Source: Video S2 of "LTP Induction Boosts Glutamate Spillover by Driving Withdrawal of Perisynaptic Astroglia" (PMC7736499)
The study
The authors image the thin processes of astrocytes that lie around excitatory synapses in the hippocampus and barrel cortex, and ask how they relate to long-term potentiation (LTP) and to the spread of released glutamate.

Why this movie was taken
It tests LTP induction at one or a few synapses rather than in bulk tissue. One CA1 astrocyte in an acute hippocampal slice (rat or mouse; not stated for this movie) is filled through a patch pipette with the dye Alexa Fluor 594. Two-photon imaging; the legend says a single optical section. Colour appears to be a heat scale of dye brightness; local brightness is used to estimate the tissue volume occupied by astrocyte processes. Caged glutamate is in the bath and is released at a spot about 1 µm from a small process by three trains of 100 laser pulses (1 ms, 100 Hz), 60 s apart. White circle: example measurement region. Clock in minutes, -15.0 to 40.5; zero is presumably the induction. No scale given.

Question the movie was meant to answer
Do fine astrocyte processes near the uncaging spot change in volume or shape after LTP induction, and if so, when and where?

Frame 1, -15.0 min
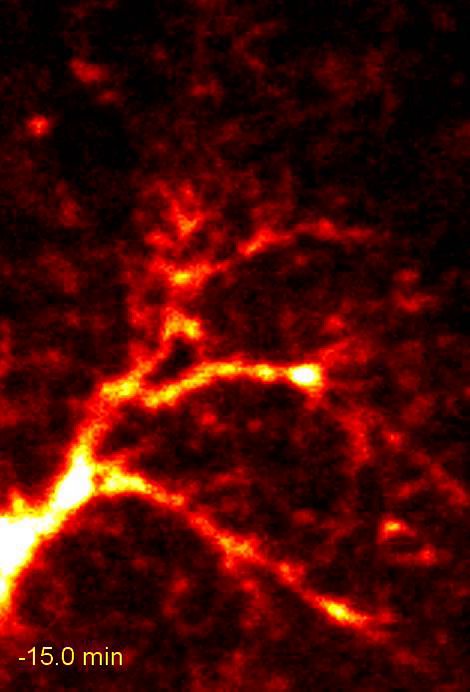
The dye shows part of one CA1 astrocyte, with a thick trunk, probably leading from the soma, that divides into tapering branches and then into a faint, patchy haze of very thin processes. These leaflets are mostly too fine to resolve, so the brightness of the haze reports how much of the local tissue volume the astrocyte occupies. The dark spaces between them hold unlabelled axons, dendrites, spines and other cells. The synapses cannot be seen.

In hippocampus generally, such leaflets lie beside many excitatory synapses and carry dense glutamate transporters, mainly GLT-1, which bind released glutamate and limit its spread to neighbouring synapses. The uncaging trains will mimic intense release at one spot, enough to activate postsynaptic NMDA receptors and induce LTP. The question is whether the nearby astrocyte processes then keep, lose or rearrange their volume.

At -15 min the cell is at baseline. Dye has already reached the thin distal branches and the haze, and the branches look continuous and unswollen. The bright knob ending the middle branch could be a local thickening or a branch turning out of this optical section; isolated bright spots may likewise be processes crossing it. One frame cannot show how much the leaflets move spontaneously, so the remaining baseline matters.

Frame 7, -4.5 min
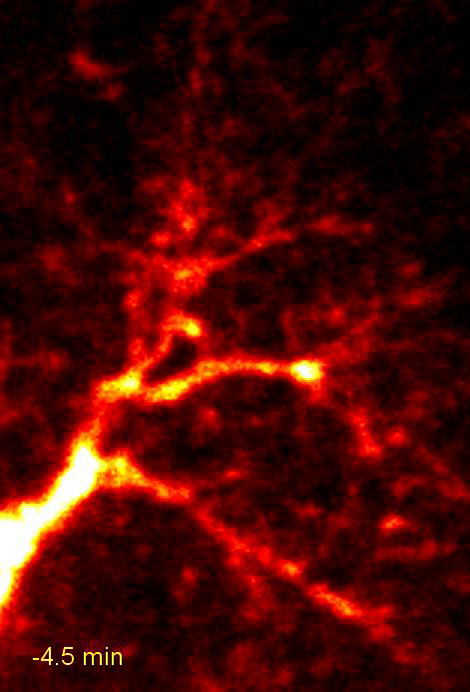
The astrocyte is still at baseline and keeps its branch architecture: the middle branch with its knob and the long lower branch hold their layout for about ten minutes, with no beading or retraction. Stable branches are expected, since they rest on a cytoskeletal core, whereas actin-rich leaflets in other preparations can remodel within minutes.

The apparent volume of the whole cell is less constant. From -15 to -10.5 min the bright part of the trunk narrows to less than half its width while the whole field dims by about an eighth. At -7.5 min the trunk is broad again and the haze between branches brightens, although the fork at the base of the upper tuft and the lower branch dim, and a thin process appears above the tuft. Trunk and leaflets changing together, then recovering between two frames, fit slow focus drift and refocusing better than swelling or growth. Small patches of haze also brighten and fade, possibly from spontaneous leaflet movement.

At -10.5 min a faint strand links the knob to the patch beyond it, favouring a branch that continues as a thinner process. Any effect of uncaging must exceed this baseline variation and stay near the spot.

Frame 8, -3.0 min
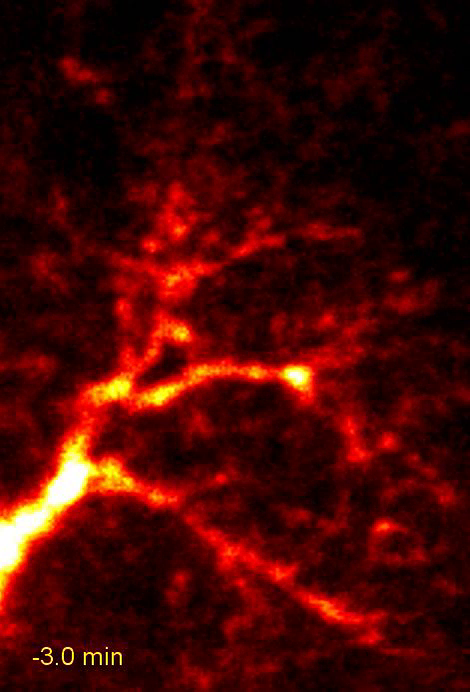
The astrocyte is still at baseline, and none of its branches visibly grows, retracts or beads. The whole arbor shifts sideways together, which is drift of the slice rather than movement of the cell. The trunk looks narrower while parts of the upper haze dim, more likely a slightly different depth of section than real shrinkage, since no separate process changes on its own.

The knob on the middle branch now tapers into a short downward extension that was fainter before, supporting a branch that bends or continues out of this section. Beyond the lower branch, a bright spot and a nearby strand now form a faint loop around a dark core. This may be a thin astrocyte sheet curving around an unlabelled neurite, but one frame cannot separate leaflet movement from a change in depth. Such shifts occur without uncaging, so a single-frame change after induction would not be convincing.

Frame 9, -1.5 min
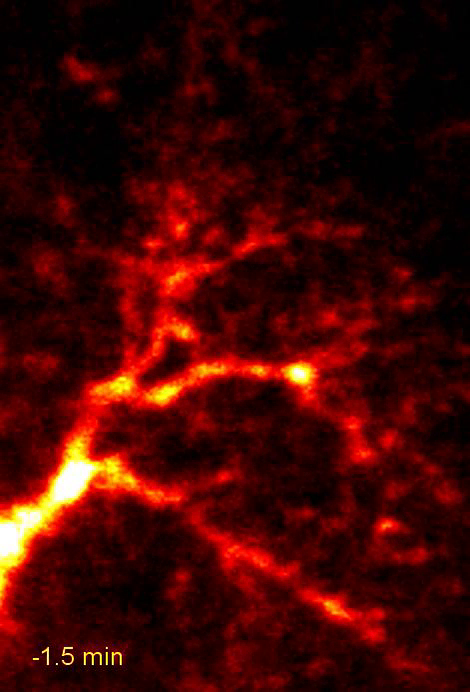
The astrocyte reaches the end of its baseline with its branch layout intact, but its whole section has been fading: between -7.5 and -1.5 min the field loses almost a fifth of its brightness, and by now the trunk looks narrower too. Thick trunk and thin leaflets dim together, as they did before -10.5 min, so slow focus drift is likelier than shrinkage of the cell. Around the upper tuft the loss is about a tenth, and in the haze beyond it about a third. A fall of this size over six minutes therefore needs no stimulus.

The finest processes also vary separately. The faint loop beyond the lower branch no longer closes: its sides dim, leaving two separate bright pieces. A thin sheet could have moved or left the section; super-resolution work shows that hippocampal astrocytes do form such loops (PMC7170846). Meanwhile, the extension below the knob reaches almost continuously to the patch beyond, as expected if the middle branch bends and continues as a thinner process. A short side process off the lower branch also looks slightly more continuous with its parent.

A response to induction should be local to the uncaging spot, last over several frames, and differ from this shared fading.

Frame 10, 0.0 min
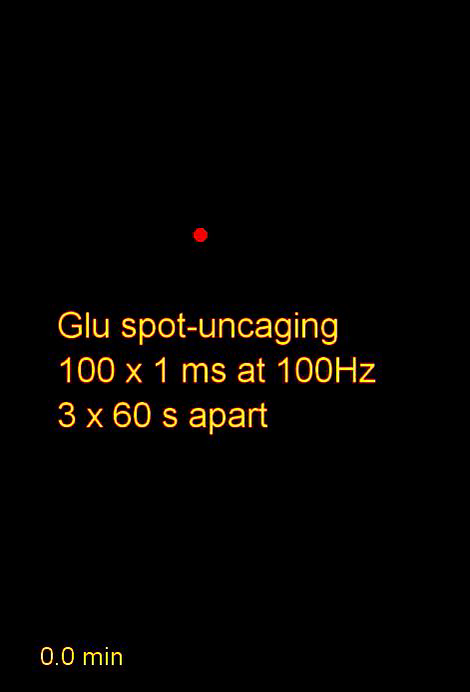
The synapses beside the astrocyte's upper tuft now receive the LTP stimulus. The cell is not shown during it, so the blank field says nothing about dye loss or retraction. The marked spot, presumably where glutamate is uncaged, lies in the leaflet haze next to a small bright process, just above the tuft's branch point. Each train lasts about 1 s, and the three together span about two minutes.

Uncaging bypasses the presynaptic terminal. The freed glutamate probably opens AMPA and NMDA receptors on spines within about a micrometre, and calcium entering through the NMDA receptors could start LTP. The same glutamate reaches astrocyte transporters and perhaps the metabotropic receptors mGluR3 and mGluR5, which can stimulate fine-process motility in astrocytes (PMC6695708). A leaflet response could therefore be driven by the potentiated synapse or directly by glutamate.

The upper tuft lost about a tenth of its brightness during the last six minutes of baseline while the whole field faded, so a real response should exceed that and persist while the surrounding haze and distant branches, such as the lower one, stay unchanged. Laser damage is another possibility.

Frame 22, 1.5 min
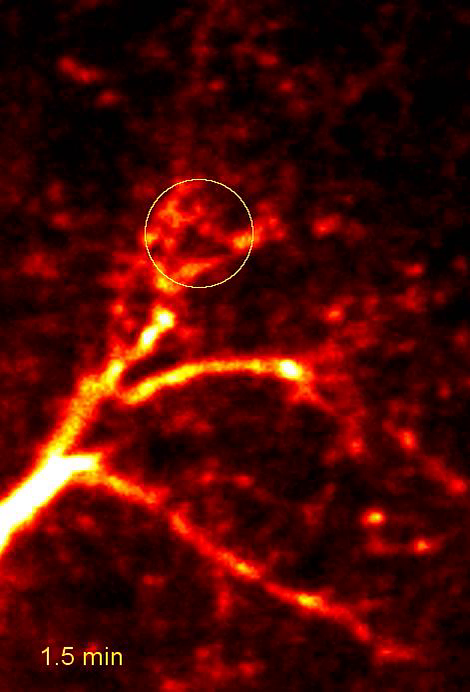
The astrocyte returns after the stimulus with its main branches and leaflet mesh present, but in a visibly different section. The trunk is now straighter, the hooked fork at the base of the upper branch has given way to a bright club-shaped segment, and the lower branch is thinner, sharper and longer. This is the largest jump in the whole baseline and induction period. The measurement area is almost half again as bright as at -1.5 min, but the haze around it has brightened by about a third too. Refocusing explains so widespread a gain better than swelling at the spot, although brief glutamate-driven swelling cannot be excluded. Later changes are therefore best compared with this frame, not with baseline.

The circle, centred on the uncaging spot, holds a mesh of fine processes around darker gaps, and a thin strand along its lower edge connects toward the tuft. No dye-free hole or swollen process marks the spot, which argues against gross laser damage. If the clock runs from the first train, the third would still be due at about 2 min.

In other uncaging experiments, calcium activates CaMKII within seconds during the induction of spine growth (PMC6592955). Similar changes may have begun here in the unlabelled spines, but no leaflet withdrawal shows yet.

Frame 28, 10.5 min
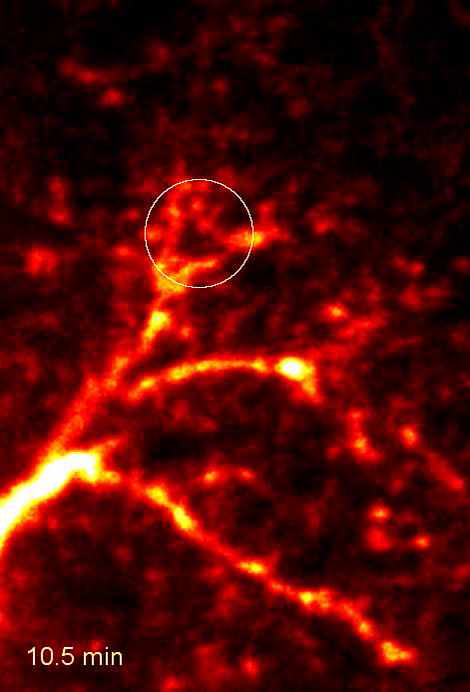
The astrocyte keeps its leaflet mesh around the uncaging spot through the first ten minutes after induction, with no measurable loss of volume. Mean brightness in the circle at 10.5 min equals that at 1.5 min; the finer haze in its upper part is only a few percent dimmer, while the strand along the lower edge brightens by about a tenth. The dark gap and the process at the far edge persist, and that process reaches inward at least as strongly as before.

The rest of the cell changes more than the spot does. By 10.5 min the upper trunk and the base of the upper branch narrow and dim, and haze well beyond the circle fades by about a seventh. The distant lower branch instead brightens by about a fifth, its tip more so, and it fills its earlier break. Opposite changes across one cell fit a gradual depth shift better than glutamate-driven remodelling. The upper branch now joins the strand in the circle almost continuously, which suggests that its patchiness at 1.5 min came from leaving and re-entering the section.

Any leaflet withdrawal, perhaps through actin remodelling, is therefore delayed or too small to detect so far. Local brightness must fall here beyond the drift elsewhere to be convincing.

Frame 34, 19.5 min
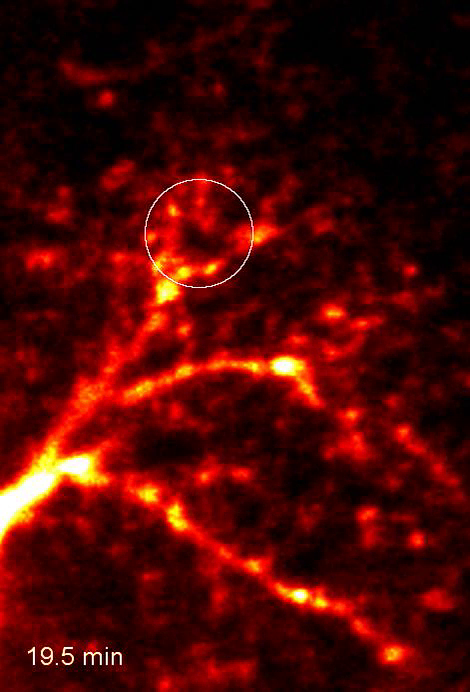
The astrocyte's finest leaflets at the uncaging spot now begin to thin. Between 10.5 and 19.5 min the haze in the upper part of the circle loses about an eighth of its brightness, and the far-edge process loses about 40% of its inward reach, most of it by 13.5 min, so the dark gap beside it opens. The haze just around the circle hardly changes over the same time. The strand along the lower edge instead brightens by about a tenth, so brightness averaged over the circle falls only slightly. It lasts as a continuous strand until 18 min, then looks broken into beads at 19.5 min, which a single frame cannot establish as fragmentation.

The gap's opening coincides with another apparent depth shift: between 12 and 13.5 min the middle branch brightens and joins the base of the upper branch, while the lower branch's tip dims and its origin becomes patchy again. That reversal supports my focus explanation for its earlier brightening. The haze well beyond the circle also fades by about a fifth.

The section then stays fairly steady, yet the sparser mesh does not recover. Gradual leaflet withdrawal, perhaps by actin remodelling, is therefore plausible and would be confined to the finest processes, since the parent branch stays intact. A tilt of the section could also trade haze for strand.

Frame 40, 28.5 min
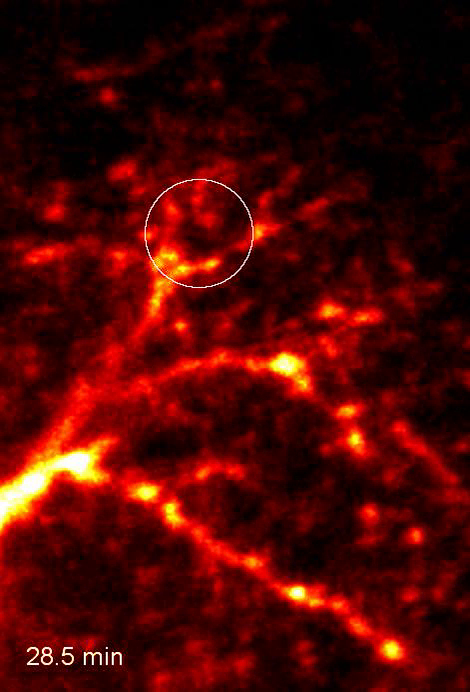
The astrocyte's finest processes near the uncaging spot thin once more at about 21 min and then hold. The haze in the upper part of the circle is then about a fifth below its level in the first minutes after induction, and it stays near that level, with a slight dip at 28.5 min. Inside the circle, the dark gap remains open, and the process at the far edge slims by about 22.5 min and does not refill. A thin strand then links it along the gap to the lower-edge process, so the beading at 19.5 min was not lasting fragmentation. That lower-edge process has brightened, so the pattern looks like less leaflet membrane around a retained thin scaffold, as expected if actin-rich sheets withdraw gradually. If the withdrawal is real, nearby synapses could lose some transporter cover and glutamate could spread farther, but neither is measured here.

The loss is patchy rather than clearly local. The haze just around the circle does not thin on average, but the haze well beyond it and the bases of the upper and middle branches dim more than the spot does. Outside the circle, haze also gives way to thin strands beside the far-edge process, and the lower branch's tip brightens, so depth shift continues. The upper branch's bright spot, distinct at 25.5–27 min, merges into a smoother process at 28.5 min, again arguing against damage-induced beading.

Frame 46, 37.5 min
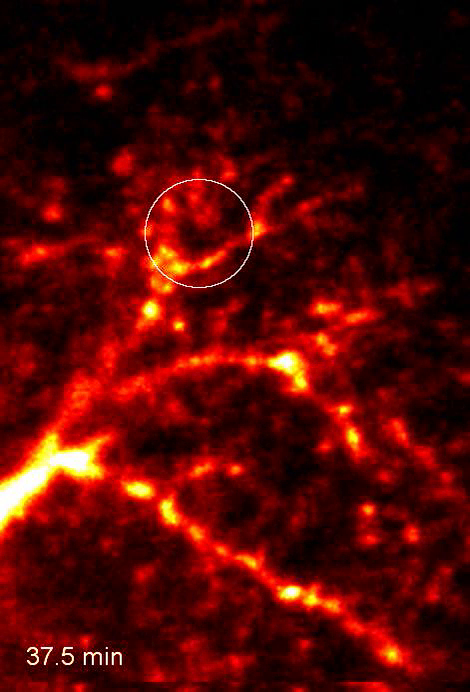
The astrocyte keeps the sparse leaflet mesh near the uncaging spot through 37.5 min, with no further loss and at most a slight rise from the dip at 28.5 min. Inside the circle the dark gap stays open, and from about 34.5 min the lower-edge strand reaches the far-edge process more continuously. Outside the circle, two thin processes running outward beside the far-edge process become clear by about 31.5 min and stay so. Either the thin scaffold is consolidating as sheets withdraw, or these strands now lie better in the section. Because strands sharpen both inside and outside the circle, the change is not specific to the spot, which favours the section.

The sharpest change is in the parent branch just below the circle. Its smooth outline at 31.5 min becomes a round bright spot with dimmer stretches on both sides at 33 min, and stays so. This weakens my argument from 28.5 min against beading. However, a similar spot came and went earlier, and the lower branch's tip dims gradually over the same interval, so a branch tilting through the section remains likelier than swelling or fragmentation.

A sustained plateau would fit lasting leaflet withdrawal after LTP, but this cannot be separated from depth drift.

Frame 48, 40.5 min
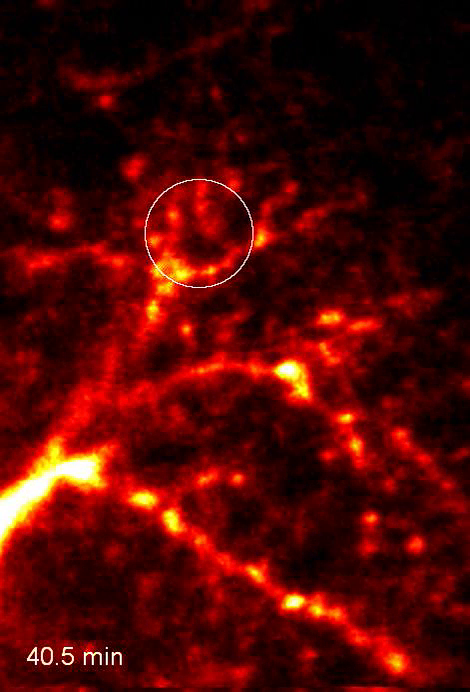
The astrocyte ends the recording with its arbor intact and the leaflet mesh near the uncaging spot still sparse, neither refilled nor clearly reduced further. The dark gap persists, bordered by the lower-edge strand and thin processes, and the strand is now joined to the far-edge process. The strand dims slightly by 40.5 min, but the whole arbor shifts together in that frame. The fixed circle therefore samples slightly different tissue, so this is not evidence of new withdrawal.

The parent branch's round bright spot persists at 39 min, then lengthens and merges with its neighbouring segments at 40.5 min. This reversal again favours a branch tilting through the section over lasting beading or damage.

Across the movie, the plausible response is thinning of the finest haze in the upper part of the circle by roughly a fifth. It arrives mainly between about 10 and 21 min and then holds, while branches survive and the lower-edge strand brightens. Because the two nearly cancel, mean brightness in the circle ends close to its 1.5 min value. Slow, probably actin-based leaflet withdrawal that outlasts the glutamate would suit the haze loss. But drift and equally large changes elsewhere leave its cause and localization unproven, and LTP itself is not shown.

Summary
An astrocyte's thin leaflets lie among excitatory synapses and, in hippocampus generally, carry transporters that clear glutamate. Here the dye shows the branches, while the haze between them reports leaflet volume. During baseline (-15 to -1.5 min) the branches kept their layout, but the whole field twice faded slowly, by about an eighth and then almost a fifth, and recovered abruptly between frames, as focus drift and refocusing would do. Glutamate uncaging, marked at 0 and not shown, was meant to activate NMDA receptors and potentiate nearby spines.

At 1.5 min a leaflet mesh filled the measurement circle, with no sign of gross damage, but the section had changed: the circle was almost half again as bright as at -1.5 min and its surroundings about a third brighter. The mesh held until about 10.5 min. Its finer haze then thinned by about a fifth by 21 min and stayed near that level, while the strand along the lower edge brightened by about 30% by the end. The haze loss would fit slow, probably actin-based withdrawal that outlasts the glutamate. However, the bases of the upper and middle branches dimmed while the lower branch's tip brightened, so changing depth contributes. Neither LTP nor glutamate spread is shown.

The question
Partly. The finest processes near the uncaging spot become sparser. Comparing 1.5 with 21, 28.5 and 40.5 min shows thinner haze in the upper part of the circle, an open dark gap and about half the inward reach of the far-edge process. Most of this arrives between about 10 and 21 min, then holds, while the main branches survive. Mean brightness in the whole circle falls by only about a tenth and ends near its 1.5 min value, because the lower-edge strand brightens.

The cause and the restriction to the spot are not established. The haze just around the circle does not thin on average, which is some support for a local loss. But haze well beyond it falls by about 40%, and the base of the upper branch dims strongly too. The section shift across induction makes the before-and-after comparison unusable by brightness alone: the circle stays brighter than baseline throughout. Volume fraction is normally read by dividing local brightness by that of the soma (PMC8211899), which is outside this field; that normalization, depth correction and unstimulated controls are needed.

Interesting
1. The distant lower branch looks fairly even at 1.5 min but carries several bright swellings at 28.5 and 40.5 min. These could be varicosities, an early stress response, the nodes that super-resolution imaging finds along thin astrocyte processes (PMC7170846), or a branch weaving through the section. Confidence in a structural change is low, because about as many bright spots were visible at -15 min. Repeated z-stacks or super-resolution imaging, with and without uncaging, would test it.

2. Outside the circle, haze gives way to thin processes. One runs toward the upper branch, brightening mostly before about 25 min and becoming more continuous by 40.5 min; two others run outward beside the far-edge process and are clear by about 31.5 min. Astrocyte volume might be redistributed from sheets into strands rather than simply lost. Confidence is low, because depth drift could reveal existing processes. Volume imaging, with and without blocking actin remodelling in the astrocyte, could test this.

3. The thin strands come to curve around the dark gap by 40.5 min. Astrocyte processes do form loops in hippocampus (PMC7170846), and this one may surround a dendrite or an enlarging spine that displaces leaflets, so neuronal growth could contribute to the thinning. The rim is moderately clear, but what fills the gap is a guess. A second dye in the neuron, followed by electron microscopy, would identify it.

